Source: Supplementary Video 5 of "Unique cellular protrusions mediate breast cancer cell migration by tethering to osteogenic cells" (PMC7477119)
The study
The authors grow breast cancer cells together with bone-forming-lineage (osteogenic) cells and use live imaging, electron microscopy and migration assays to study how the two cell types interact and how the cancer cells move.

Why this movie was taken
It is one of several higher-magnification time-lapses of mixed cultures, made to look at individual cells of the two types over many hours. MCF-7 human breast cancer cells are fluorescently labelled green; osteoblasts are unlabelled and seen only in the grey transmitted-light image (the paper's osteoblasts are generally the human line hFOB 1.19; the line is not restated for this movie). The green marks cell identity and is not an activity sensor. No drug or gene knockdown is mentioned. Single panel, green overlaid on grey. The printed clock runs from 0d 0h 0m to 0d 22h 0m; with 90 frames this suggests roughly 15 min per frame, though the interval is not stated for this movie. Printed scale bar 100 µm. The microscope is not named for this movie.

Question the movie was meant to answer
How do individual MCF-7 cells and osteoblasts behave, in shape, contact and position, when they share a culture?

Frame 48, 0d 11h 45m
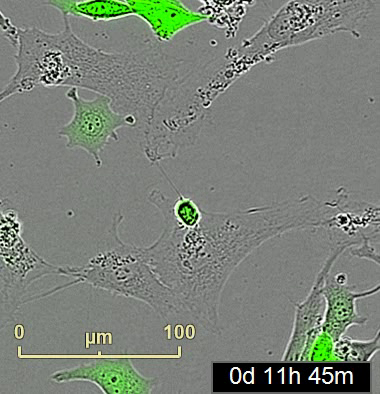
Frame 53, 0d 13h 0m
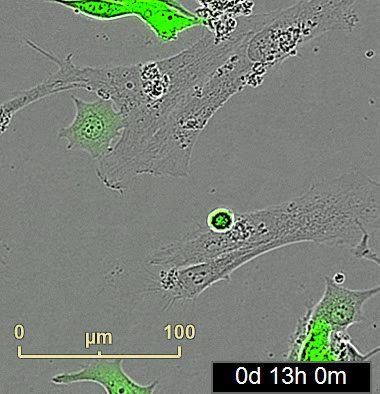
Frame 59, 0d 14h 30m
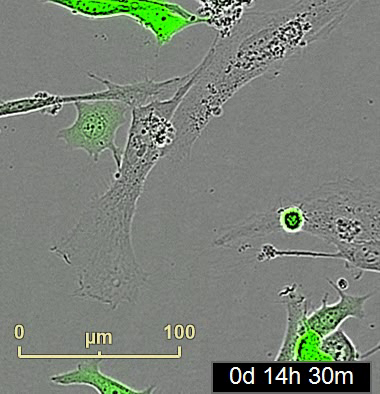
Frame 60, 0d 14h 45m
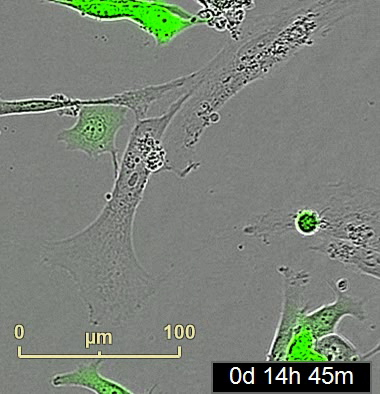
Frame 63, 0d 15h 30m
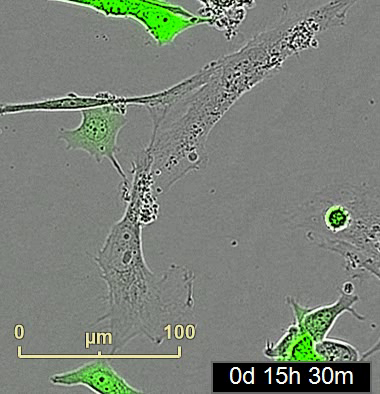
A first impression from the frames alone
A rounded MCF-7 cell stays on a migrating osteoblast for about 10 h without visibly dividing, respreading or losing label. Seen: the cell is round by 11h45, moves with the carrier to the field edge, is briefly out of view, and a very probably identical round labelled cell is present until 22h. Established: normal mitotic rounding usually resolves much sooner, and the probable division elsewhere in this field was respreading soon after cleavage. Inference: the state could be survival without substrate adhesion, mitotic arrest, slow death, or a cell partly or fully enclosed by the osteoblast. Its persistence on a moving carrier, ending again near the granule-rich region, is not explained by the background.

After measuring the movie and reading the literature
Detached cancer cell stays round on osteoblast
One breast cancer cell, pulled loose from the dish, stayed round and labelled on or against a moving bone-forming cell for about ten hours, but one cell in another movie stayed round as long with no bone-forming cell visibly touching it, and whether the carried cell was alive was not tested.

Whether this cell was alive, in mitosis, or on top of rather than inside its carrier could not be tested: the movie has no depth or marker, and my texture test did not separate the cell from debris.

What is seen is one event. A green MCF-7 cell is held by thin tethers beside osteoblasts. Between 10h30 and 11h30 its last attachments give way, it jumps about 57 µm and becomes compact. It stays round, about 14-15 µm across, to 22h, and is displaced 111 µm in the first 4.5 h as the osteoblast migrates. Two frames lack it; the edge signal before and after lies at a similar height, so the returning cell is very likely the same, although its area is about 15% larger. Label shows no net loss after rounding. Retention across rounding is unknown because the display is clipped.

The cause is inferred. The simplest account is that an interphase cell lost its grip and rounded, as HeLa cells do after partial de-adhesion (PMC10165398), while sticking to the osteoblast. One cell in Video 4 shows the same order, though the round pair seen later could be a division or a second cell. In Video 6 one carried cell is round about 3 h and then spindle-shaped; its area grows only modestly, so this is elongation, not proven respreading. A second cell there is round on its carrier for the first frames. None of the five other movies shows ten hours of rounding on a carrier.

Three results go against a special role for the carrier. One cell in Video 3 is round for about 10.7 h with no osteoblast visibly in contact. In the main movie a second MCF-7 cell begins to retract before visible osteoblast contact and without visible pulling, yet ends round beside an osteoblast. And many MCF-7 cells are round in Video 1, where no osteoblasts are present, although I did not measure for how long. Poor health is therefore a serious rival. Mitotic arrest is less likely: the one probable division in the field resolved within hours, but size cannot exclude it.

The source paper, nearest to this finding, already reports abrupt co-migration and cites this video. I read its text around keywords and opened Fig. 2 and supplement page 11; other figures and Supplementary Fig. 1b remain unopened because no calls are left. What remains new is only the duration of the round state in one carried cell. Viability dyes and longer tracking of many carried and uncarried cells are needed before any wider claim.

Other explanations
(1) Loss of viability or slow death, about 25%. For: permanent rounding; Video 3's isolated round cell. Against, weakly: no net label loss, no fragmentation, changing projections; MCF-7 lacks caspase-3 and can die without classical fragmentation (established knowledge), and projections may be carrier ruffles or retraction fibres. Texture test: frame-to-frame correlation 0.68 for the cell, 0.68 and 0.79 for debris, 0.87 for a spread nucleus, so it supports neither side. (2) Mitotic arrest, about 8%. The one probable division in this field was round from about 7h45, two bodies by 9h15 and reshaping by 10h. Rounding after release argues against arrest; size does not decide, since the second rounding cell also ends at about 15 µm and its cause is unknown. (3) Partial or full enclosure, about 5%. Overlap with the carrier allows it; full halo and no visible vacuole or crescent nucleus argue against; depth untested. (4) A different cell after the gap, about 2%: two empty frames and a similar height argue against; the 15% larger area slightly for.

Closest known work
Nearest: PMC7477119 (source, opened in part), which reports the carriage by tethering in this same movie. Left as new: only the length of the round state in one carried cell. PMC10165398 (opened in part): interphase HeLa cells round actively after enzyme-induced partial de-adhesion and can respread; no carrier. PMC9688235 (opened in part): MCF-7 clones become round, about 15 µm, in suspension after weeks with blood-lineage cells; no carriage. PMC2374484 (opened in part): MCF-7 adhere to and grow on marrow mesenchymal stem cell monolayers as single cells; no carriage. PMC3296689 and PMC5505699: abstracts only (MCF-7 to fibroblast adhesion; entosis at mitosis).

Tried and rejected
Size as a test for mitosis: not discriminating. Interior texture as a life test: failed its controls. Projection strength as annulus contrast: noisy, no trend, no control. Absolute label retention across rounding: unusable, clipped display. Long rounding needs a carrier: contradicted by one cell in Video 3. Rounding always follows pulling: contradicted by the second cell in the main movie. Video 6 as respreading: narrowed to elongation, since its area rises only from about 770-830 to 860-1020 px. Video 1 (MCF-7 alone) shows many round cells, but durations were not measured.

